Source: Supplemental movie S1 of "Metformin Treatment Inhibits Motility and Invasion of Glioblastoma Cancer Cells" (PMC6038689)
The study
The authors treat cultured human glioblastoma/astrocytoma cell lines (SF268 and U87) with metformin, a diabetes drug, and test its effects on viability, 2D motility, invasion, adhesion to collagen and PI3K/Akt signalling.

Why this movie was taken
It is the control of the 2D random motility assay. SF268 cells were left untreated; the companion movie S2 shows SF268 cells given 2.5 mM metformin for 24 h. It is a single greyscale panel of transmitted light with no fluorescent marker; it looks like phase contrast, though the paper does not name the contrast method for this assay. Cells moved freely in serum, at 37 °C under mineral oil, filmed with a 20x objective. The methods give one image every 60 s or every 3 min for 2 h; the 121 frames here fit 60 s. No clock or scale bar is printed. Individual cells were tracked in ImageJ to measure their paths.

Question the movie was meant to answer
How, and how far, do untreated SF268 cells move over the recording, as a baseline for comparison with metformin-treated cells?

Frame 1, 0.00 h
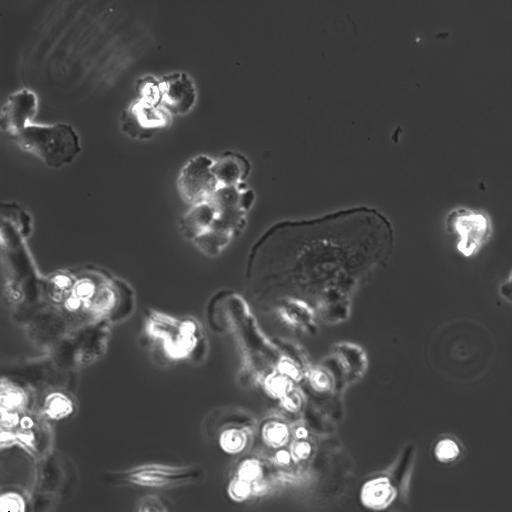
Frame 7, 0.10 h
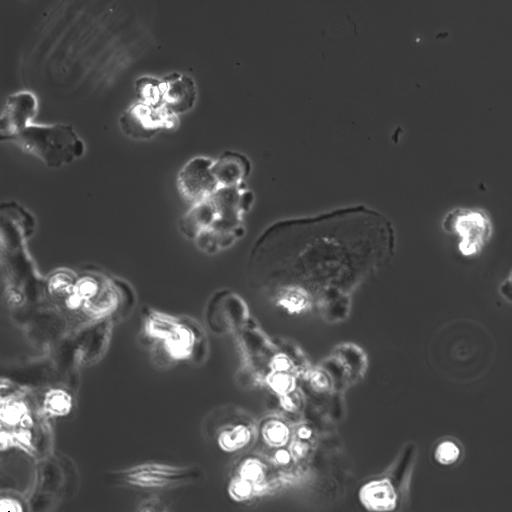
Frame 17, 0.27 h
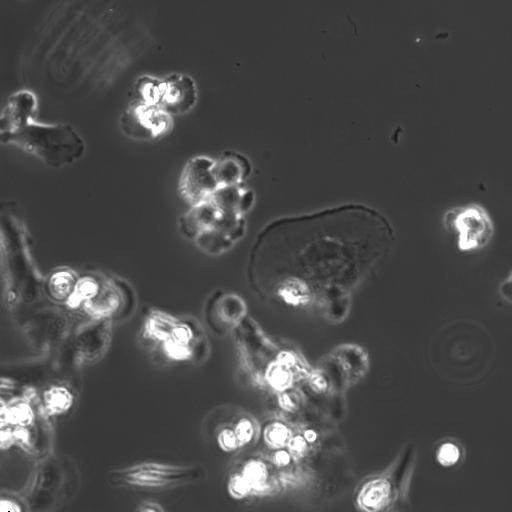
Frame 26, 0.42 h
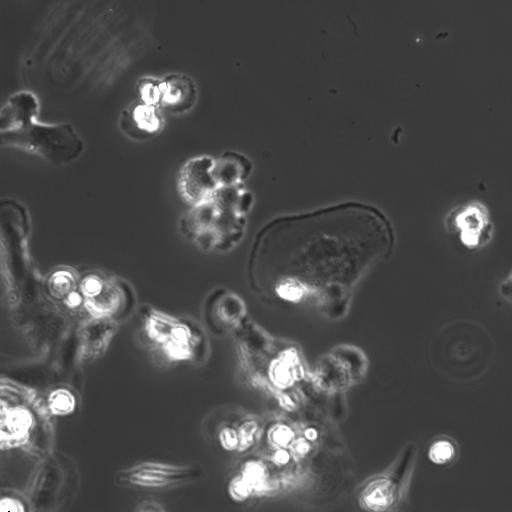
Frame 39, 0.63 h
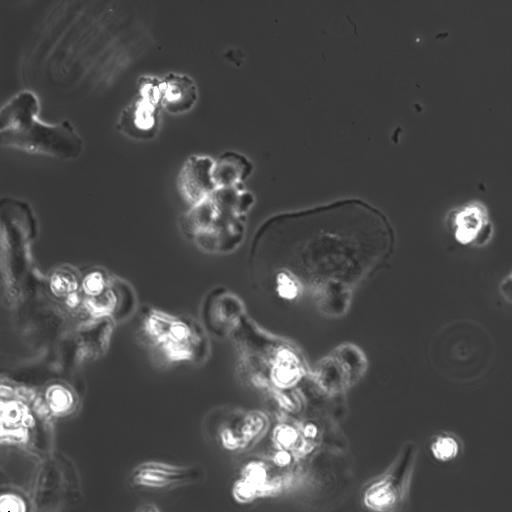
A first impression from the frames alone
The cleft cell dims inside an outline that was already present, so it may lie on or inside another cell rather than be respreading. Seen: in the first frame a faint arc already surrounds the bright round body, off-centre on the side away from the cluster. The far margin of that arc stays in almost the same place to the end. Within it the body is cleft, forms a tube and vesicle-like lumps, and fades to a dim granular patch. Inference: simple respreading should carry the margin outward, whereas here the footprint hardly changes. Three readings fit: a rounded cell keeping its own thin lamellar skirt, a rounded cell collapsing on top of a flat neighbour, or a cell-in-cell or engulfed cell breaking down. This weakens my earlier failed-division and flattening readings. Caveat: a phase halo around a thick body can look like an arc, but this arc is eccentric and remains after the body dims.

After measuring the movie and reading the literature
Pinching tumour cell flattens inside an existing outline
One bright round tumour cell pinches into two lobes and then flattens, inside a thin outline that was already there on one side and was exceeded on the other, which fits a rounded, probably dividing cell settling back down better than a cell inside another.

Neither who owns the outline nor whether this cell divides can be tested in this unlabelled movie; what follows is one cell seen in phase contrast.

The first reader saw a bright, early-cleft cell fade inside a faint outline already there, and suggested it lies on or inside another cell. The outline is real: an eccentric thin arc surrounds the body from frame 1. On the left and upper left its outer edge moves 2.5 px or less in two hours, with almost no stage drift. It is not the body's halo, because bright pixels fall from 398 to about none while the arc stays at 74-78 grey levels.

The claim that the footprint hardly changes is half right. On the cluster side the outermost rim goes from about 21 px to 28-32 px as the right lobe elongates. Phase fringes make that figure approximate, but it is the outward movement that the reader said would count against the idea.

The body changes from 27 x 24 px to 41 x 20 px in about 12-15 frames. Two of two pinching cells followed in S5 (SF268 with DMSO) change in the same way at a similar pace, one with the same one-sided cleft. None of 7 other bright bodies or groups in this movie does so cleanly. I infer division or attempted division, at about 60%.

Several results went against that. Two of the 7 other bodies also fade and flatten without pinching, and one pair of touching bodies becomes a single outline. The two lobes look like one crescent by frames 45-57, and their sizes could not be compared. Flattening of a rounded cell is therefore better supported (about 80%) than division itself.

Cell-in-cell is unlikely (about 5%). No vacuole rim is seen, other bodies fade alike, and published inner-cell breakdown takes many hours. A flat neighbour owning the arc stays open (about 40%): in S5 one divider lies over spread neighbours and the isolated one has no skirt.

The full sequence repeats in 0 of 5 other movies; S5 stops before respreading, and S2, S3 and S4 were sampled thinly. The paper does not mention the event; Figs 2 and 5 show only bars for this assay. The nearest work reports that daughters reoccupy the mother's footprint and can spread unequally, so little is new beyond an unproven one-sided margin. A membrane and a nuclear label would settle it.

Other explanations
1. The arc belongs to a flat neighbour under or beside the cell (about 40%; compatible with the above). For: crowded cluster; one S5 divider sits over spread neighbours and the isolated one has no skirt. Against: the outline looks like one contour around this body in frame 1 and one oval at the end. Not testable without a membrane label. 
2. Rounded cell lobing or blebbing and respreading without division (about 30%). For: 2 of 7 other S1 bodies flatten without pinching; two-body groups change shape and merge. Against: the match to S5 in shape and pace. 
3. Cell-in-cell with inner-cell breakdown (about 5%). For: eccentric outline, lumps, loss of brightness. Against: no vacuole rim seen; the rim moves out with the body on one side; the bright body is gone in about 80 min, while published stages in MCF7 last about 1, 7, 3, 3 and >24 h; other bodies fade alike. 
4. Death and lysis (about 5%): not excluded; no viability dye. Against: the arc and the surface rings stay active to the end. 
5. Phase halo as the whole arc: rejected on the left side; contributes on the right. 
6. Drift or brightness change: rejected.

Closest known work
Nearest: PMC7614879 (opened, passages). Same: daughters respread to reoccupy the mother's footprint, guided by retraction fibres, and may spread unequally (raised by oncogenic Ras). Differs: MCF10A, quantified over many cells; here one unlabelled SF268 cell with a visible margin on one side. Left as new: only that one-sided margin in this cell line, unproven. 
PMC4949487 (opened, passages): adhesion causes asymmetric furrow ingression; differs: bottom versus top there, in the image plane here. 
PMC7619237 (opened, passages): division that keeps interphase shape in elongated cells; differs: this body is round. 
PMC5624876 (opened, passages): entosis stages in A431/MCF7; durations and shapes do not match. 
PMC10104879, PMC6122981 (abstracts only): adhesion falls at mitosis.

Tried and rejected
First crops and the kymographs in a check were centred too low and are not used for the arc. One drift patch gave a failed registration at the last point (3.6, 22.9 px). Watershed lobe areas were contaminated by a merged neighbour and gave unequal lobes (about 355 and 630 px), so equality is not claimed. The edge threshold in a check fails at 276-300 deg, and reads noise at 132 deg in the last block. The numeric halo control in a check used a centre 11 px off; only its picture and a check are used. In a check the automatic axes for clusterTop, clusterMid, left1 and bottomR merge with neighbours or the frame edge, so those bodies were judged by eye.

